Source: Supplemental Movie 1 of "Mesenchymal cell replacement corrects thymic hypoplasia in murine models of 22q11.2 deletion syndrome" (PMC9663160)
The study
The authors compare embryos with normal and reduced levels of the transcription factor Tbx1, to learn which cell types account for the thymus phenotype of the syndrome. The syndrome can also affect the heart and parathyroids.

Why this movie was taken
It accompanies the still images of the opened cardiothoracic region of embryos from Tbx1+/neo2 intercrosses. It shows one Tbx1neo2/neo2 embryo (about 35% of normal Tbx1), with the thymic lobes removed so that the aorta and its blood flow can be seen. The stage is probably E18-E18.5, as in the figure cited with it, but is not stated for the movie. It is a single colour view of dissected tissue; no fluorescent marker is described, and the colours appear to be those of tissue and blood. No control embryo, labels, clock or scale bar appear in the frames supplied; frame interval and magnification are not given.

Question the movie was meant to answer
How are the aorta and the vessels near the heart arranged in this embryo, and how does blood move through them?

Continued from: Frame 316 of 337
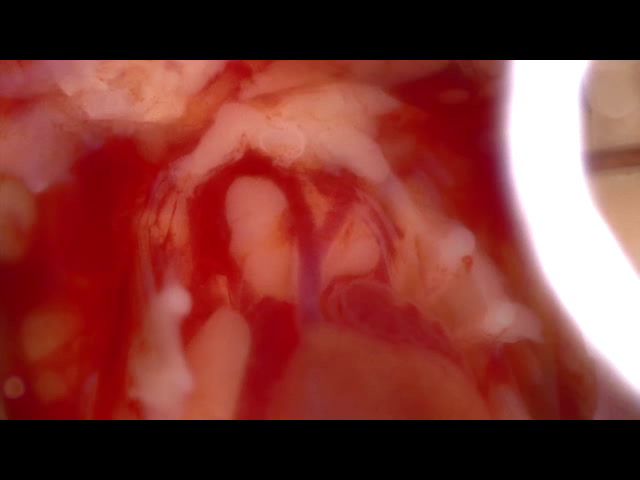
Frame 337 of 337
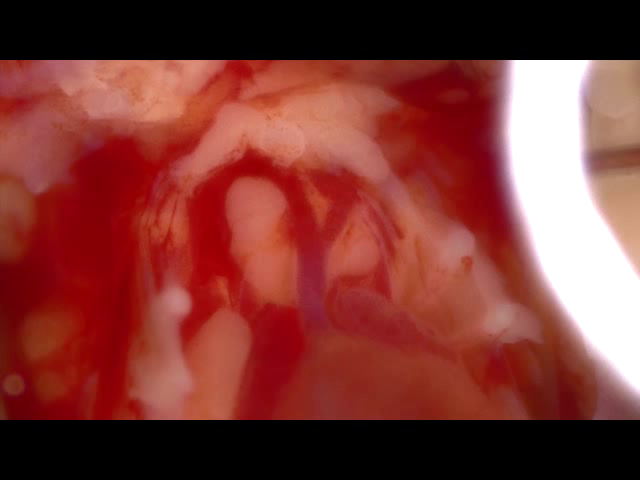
The heart completes one more cycle and the movie ends during ejection, with the sixth atrial squeeze seen also conducting to the ventricles. The chambers rest through frame 325. By frame 327 the left atrial appendage has collapsed to a pale flap and the presumed right atrium's upper border has dropped. The right atrium recovers from about frame 331, the left appendage only from about frame 334, and the trunk starts to widen a frame later. By frame 337 the trunk is more than a third wider than at rest, both limbs are thicker and darker, and the ventricular border has drawn down.

This squeeze came about 52 frames after the last, shorter than most, so the atrial rhythm probably varies more generally than the single early impulse I favoured. The atrioventricular delay again stays close to nine frames, so the variation lies mainly in the rest between beats.

Across every beat, one pulsing trunk fills two headward limbs, with no visible leftward arch. The authors' legend describes this embryo as having an interrupted arch of type B, and the limbs would then carry the carotid supply. The descending aorta's supply and any separate pulmonary trunk remain unseen, and flow direction is inferred from pulsation.

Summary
The heart works as a staged pump: both atria squeeze, the right slightly first, the ventricles eject after a short delay, and an elastic outflow trunk stores part of each stroke. The movie opens with the trunk distended, then recoiling by frame 28. Six atrial squeezes follow, starting near frames 48, 107, 174, 216, 275 and 326, each flattening the left atrial appendage. Each is followed about 8 to 11 frames later by one ejection, starting near frames 58, 116, 182, 226, 282 and 335, when the trunk widens by more than half within a few frames (the last is cut off by the movie's end) and its two limbs swell with it. The trunk stays full for about 9 frames, then narrows quickly as the ventricles relax and slowly afterwards, to a little under two thirds of its peak width, while the appendage refills. Atrial intervals vary from about 42 to 67 frames, yet the atrioventricular delay and the time the trunk stays distended hardly change, so conduction is one-to-one and the variation lies in the rest. Chamber identities are inferred from position and motion, and real time is unknown.

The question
The movie answers this partly. One straight, pulsing trunk leaves the heart and forks into two headward limbs, seen distended in frames 1 and 61 and narrow in frames 218 and 276. Both limbs swell by a similar fraction with the trunk after ventricular contraction, so they probably share its supply, with blood moving headward in pulses. No arch is seen crossing to the left. The authors' legend identifies an interrupted aortic arch type B, a defect found in about 90% of embryos of this genotype (PMC12829771). In type B the gap lies between the left common carotid and left subclavian arteries, and the descending aorta depends on the ductus (PMC13485514). The visible fork fits this, with the left limb as the left common carotid and the right limb carrying the right carotid supply. The frames alone do not prove it: the pulmonary trunk, ductus, subclavian arteries and descending aorta cannot be identified. An undivided outflow is not excluded here, but septation defects were not apparent in this line (PMC12829771). Flow direction is inferred, because no blood cells are tracked, and no control embryo is shown.

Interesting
Atrial timing is uneven while conduction stays one-to-one. Delay and ejection time are steady from beat to beat, which argues against uneven video timing and for a pacemaker that varies, perhaps from cooling, low oxygen or stress. A Tbx1 link is a guess: hearts with about 15% Tbx1 have roughly half the normal vagal nerve length (PMC6306933), but this embryo's nerves are unseen. Timed video with ECG in warmed, oxygenated mutants and littermates would separate these.

The right atrium starts its squeeze about one frame before the left in nearly every beat, and recovers about one to four frames earlier. The lead in onset fits an impulse from the sinoatrial node; the larger lead in recovery could also reflect venous return or wall stiffness. Confidence is good for the order and low for the cause. High-speed optical mapping with atrial pressure would test it.

Pale, lobed bodies flank the trunk unequally, the larger on the embryo's right, although the thymic lobes were reportedly removed. They could be residual thymus, lymph node, fat or other neck or chest tissue. Their asymmetry is clear in this one view, but their identity is a guess. Serial sections stained for FOXN1, keratins and CD45, with a parathyroid marker such as PTH, would identify them.

